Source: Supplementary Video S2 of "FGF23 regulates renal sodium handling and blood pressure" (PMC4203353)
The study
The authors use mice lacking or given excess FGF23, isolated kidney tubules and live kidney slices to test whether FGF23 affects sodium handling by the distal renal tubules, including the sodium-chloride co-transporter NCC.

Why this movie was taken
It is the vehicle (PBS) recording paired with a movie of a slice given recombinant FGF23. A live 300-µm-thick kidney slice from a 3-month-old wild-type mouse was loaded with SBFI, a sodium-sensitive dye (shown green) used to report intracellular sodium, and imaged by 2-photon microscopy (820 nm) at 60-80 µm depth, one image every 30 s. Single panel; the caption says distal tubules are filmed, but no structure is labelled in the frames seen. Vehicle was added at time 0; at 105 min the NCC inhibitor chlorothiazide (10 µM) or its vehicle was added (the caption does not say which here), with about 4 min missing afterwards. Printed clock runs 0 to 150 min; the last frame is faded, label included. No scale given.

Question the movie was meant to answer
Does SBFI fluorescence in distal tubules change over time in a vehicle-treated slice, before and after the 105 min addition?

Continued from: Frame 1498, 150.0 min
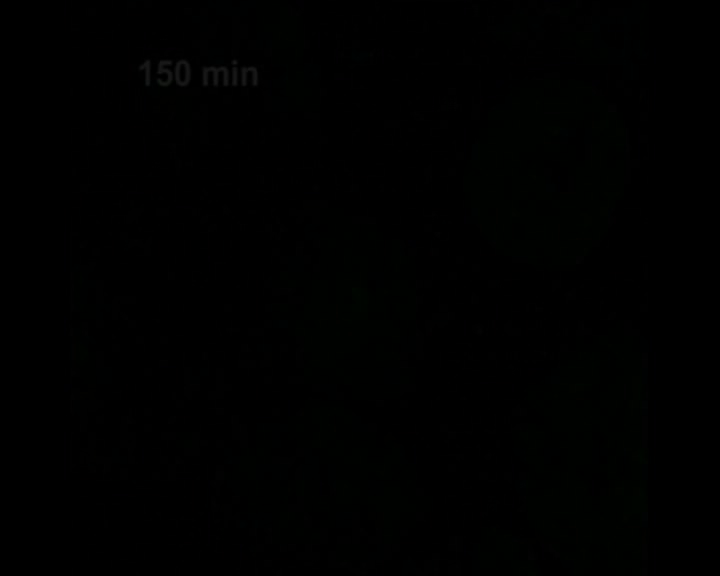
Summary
In distal convoluted tubule cells, NCC brings sodium in from the lumen and Na⁺/K⁺-ATPase pumps it out toward the blood, so cell sodium reflects the balance of the two. In this slice, SBFI loaded the tubule epithelium unevenly, with an oval tubule and its large neighbour brightest and within a few percent of each other. The file shows one sequence of about 60 different images three times, restarting near 48 and 99 min: fine dye pattern and random grain match image by image in tubules and interstitium alike. Within that sequence SBFI creeps up by about 6% in the oval, 8% in the large neighbour, 11% in the bright part of the middle tubule and 3-5% in the tubule below it, with no rise in the interstitium. The epithelium keeps its borders, with no swelling visible. The change near 47.5 min is a blend into a differently framed, brighter display, not a depth shift, and the small drop at the "105 min CTZ" label is the sequence starting again. From about 147 min the video fades out. The slight rise fits near-balanced sodium entry and pumping with dye still settling, but a small sodium change or focus drift could look the same.

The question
This movie answers the question only for a short stretch of vehicle. SBFI rises slightly from 0 to about 47 min by frame number (0, 12.3 and 31.3 min). The images at 66.9 and 85.9 min repeat earlier ones, and so do those labelled as following the addition (101.5, 115.0 and 134.0 min), so they cannot show stability to 105 min or any effect of chlorothiazide. About 290 images would be expected for 150 min at one every 30 s. Sixty would cover 30 min at that rate, unless the sequence was thinned, so its true times are uncertain. The paired FGF23 movie does not repeat in this way: its tubules roughly double in displayed brightness before the 105 min addition and are dimmer afterwards, but its background also changes abruptly at a cut, so the two displays are not calibrated against each other. Two-photon SBFI excited at 800 nm dims as sodium rises in olfactory neurons [PMC5329072], so the sign needs calibration here too. The original image series, with intensities measured in identified distal tubules, are needed.

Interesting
First, SBFI rises unequally between tubules while the interstitium stays flat. Segments may differ in dye release, retention or sodium; I am fairly sure of the small rise but not of its cause. Staining the slice afterwards for NCC and a proximal marker, then calibrating SBFI with ionophores at known sodium, would separate these.

Second, a compact focus in the middle tubule brightens by about a quarter over the sequence, more than the tubule around it. Its cells may export dye into a narrow lumen or hold it near the apical membrane, but a depth drift could explain it, so confidence in the cause is low. Depth stacks with a membrane marker, with and without probenecid to block organic anion transport, would test this.

Third, the oval and the large tubule below it keep dark centres in the same place, the large one with a fainter signal inside. They are probably narrow or collapsed lumens, with moderate confidence for the large tubule, and the smaller dark spots around them could be nuclei or vacuoles. A nuclear dye and depth stacks would identify them, and perfusing an isolated tubule would show whether an open lumen permits a thiazide response.

